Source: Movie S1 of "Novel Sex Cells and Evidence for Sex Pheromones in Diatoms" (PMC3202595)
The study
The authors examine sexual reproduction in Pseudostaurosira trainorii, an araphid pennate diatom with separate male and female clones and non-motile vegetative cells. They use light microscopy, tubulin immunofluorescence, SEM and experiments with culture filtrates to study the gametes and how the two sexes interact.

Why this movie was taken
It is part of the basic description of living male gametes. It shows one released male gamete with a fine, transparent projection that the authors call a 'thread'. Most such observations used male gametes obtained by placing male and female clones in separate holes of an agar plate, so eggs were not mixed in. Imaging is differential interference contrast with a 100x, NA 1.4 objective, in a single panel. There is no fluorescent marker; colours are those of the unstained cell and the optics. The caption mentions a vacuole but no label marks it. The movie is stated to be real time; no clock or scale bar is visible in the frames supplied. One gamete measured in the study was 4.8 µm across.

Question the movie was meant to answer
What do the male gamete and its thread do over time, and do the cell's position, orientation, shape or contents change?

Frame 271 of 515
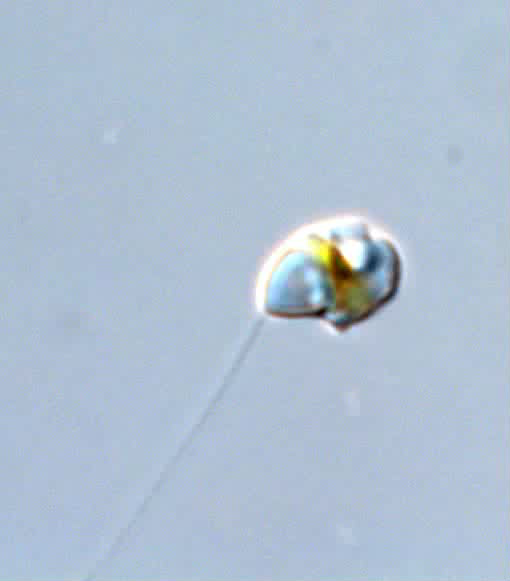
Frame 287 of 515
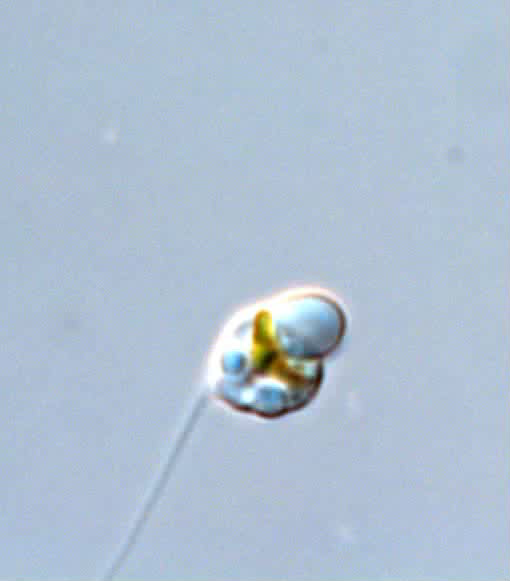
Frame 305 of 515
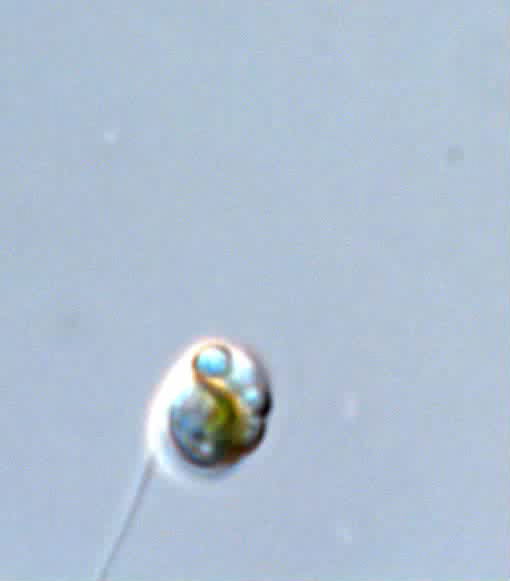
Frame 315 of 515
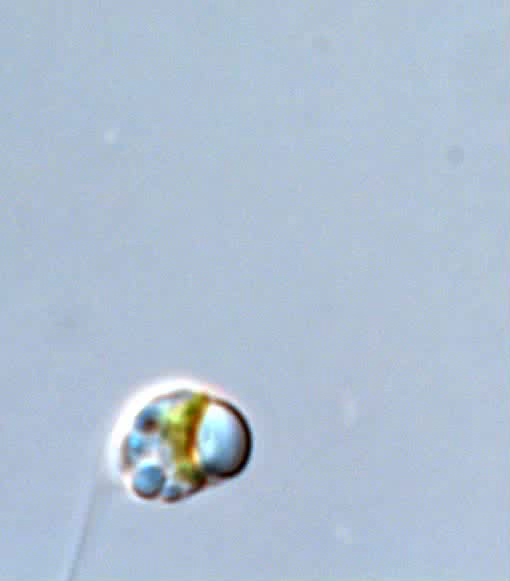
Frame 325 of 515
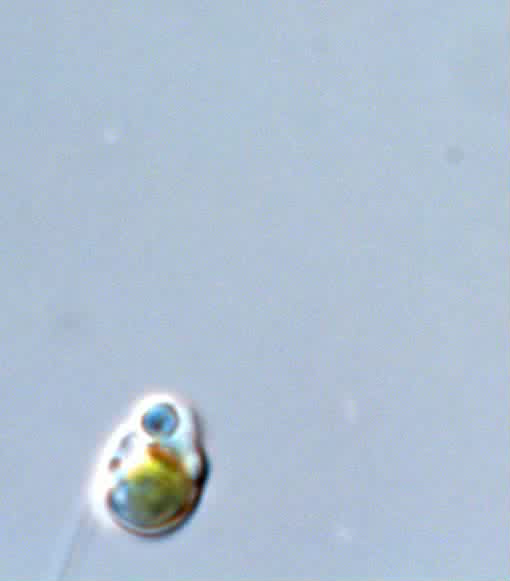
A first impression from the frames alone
The gamete abruptly travels thread first while spinning, as if hauled along its own thread. Seen: after a long quiet phase the cell moves about two cell lengths toward the outer thread within some 60 frames. The thread stays mostly straight, and the cell spins clockwise throughout. Established: a cell this small stops almost at once without force, so the movement needs continuing drive or flow. Inference: reeling in or shortening against a distant hold, or thrust along the thread, would let a non-flagellated male gamete move and perhaps haul itself to an egg. No egg is visible, so visible egg contact is not needed. Some of the later path runs across the thread, so pulling is not the whole account.

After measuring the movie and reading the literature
Diatom male gamete travels along its thread
In one movie, one diatom male gamete without a flagellum spins and travels about two cell lengths toward its own thread, then goes back without spinning; the paper already describes movement by an attached thread, although this movie's caption says the cell stays in place.

Male gametes of this diatom have no flagellum, so what moves them matters for how a non-motile species outbreeds. The first reader saw one gamete abruptly travel thread-first while spinning. That is real, in one cell and one run. The cell moves 294 px, 1.7 to 2 cell lengths, between frames 265 and 325, about six times faster than in the quiet phase before. Of its path, 325 px lies along the thread, with a smaller sideways part that grows late. It turns about 1.8 times meanwhile. Background specks stay put apart from one small displacement, so the stage did not move.

The cause is not tested by this movie. The thread tip is never in frame, and whether the thread stood still while the cell moved could not be measured: the method that recovers outward thread motion in frames 84-125 and none in the quiet phase gives chance values during travel. Two of three spinning spells gave no travel, so spin alone is not enough. The pointed vacuole and dark thread seen during travel also appear in the early spell without travel, so they mark retrieval, not a hold. Winding 644 degrees would take in about twice the distance moved. The best reading remains that the outer thread was held outside the frame and winding drew the cell toward it. It rests on alignment, timing, a bead that fades at onset as in Fig. S7, thread wound round the cell in Fig. 4 and the authors' own account. Local flow is unlikely but not strictly excluded.

The first reader missed the return. In frames 380-450 the cell goes back 310 px along the thread with little rotation, at 4.4 px/frame, close to the 4.7 px/frame at which a bead left the cell earlier. A held thread being extruded would do this, but thread motion then was not measurable and the thread is not bowed more than in free extrusion.

The mechanism is not new. The Discussion says movement of more than a cell length occurs by extrusion or spinning retrieval when the thread attaches, and that the gamete is drawn to the attached part as it spins. The Results describe a free male pulled to a trapped egg. Movie S1's caption says the cell remains in place and Fig. 2 uses only the early part, so this movie shows more than its caption says. Movie S2 shows spinning retrieval without comparable travel. Tabularia males make jump-like moves with pseudopodia. What is left is a measured example.

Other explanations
1. Drag on a long free thread without a fixed hold (about 12%). For: winding exceeds travel. Against: similar spin in frames 1-110 gave about +8 px, unless the cell was stuck then. 
2. Local flow or drift (about 8%). Against: specks do not travel with the cell, and the one displaced speck shifts about 11 px left and 12 px down while the cell goes about 300 px up. For: most specks may be on glass or optics, so local flow is not strictly excluded. 
3. Thrust from the thread (about 4%). Against: no beat seen in the frames examined; median bow is about 3 px over about 185 rows in the haul; the authors say threads cannot beat. 
4. Amoeboid crawling (about 1%): the paper says it is relatively slow, without spinning, and so far seen only when compatible clones are mixed.

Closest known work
PMC3202595 (opened, the source): nearest; same species and same mechanism stated in words. Left as new: only the track, speed and spin-to-travel numbers, and the mismatch with this movie's caption. 
PMC4081721 (opened at passages, Tabularia fasciculata): non-flagellated male gametes spin, shuffle and make jump-like displacements with extrusion and retraction of pseudopodia; differs in genus, in the projections being called pseudopodia, and in treating tracks as a random search. 
PMC5558960 (opened at passages): only cites motile male gametes of Tabularia, Pseudostaurosira and Ulnaria.

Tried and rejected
Thread-line search gave no output (probably timed out); replaced. A single common pivot was not found: the thread bows and turns from 37 to 17 deg. Bead tracking through the haul failed because the bead fades near frame 266. Texture correlation of the thread worked in the two phases with visible beads, not in early retrieval, haul, return or late phase. Bow as a sign of compression on the return did not differ from free extrusion. Drift and repeated frames were not supported. Two wider searches found no new case.

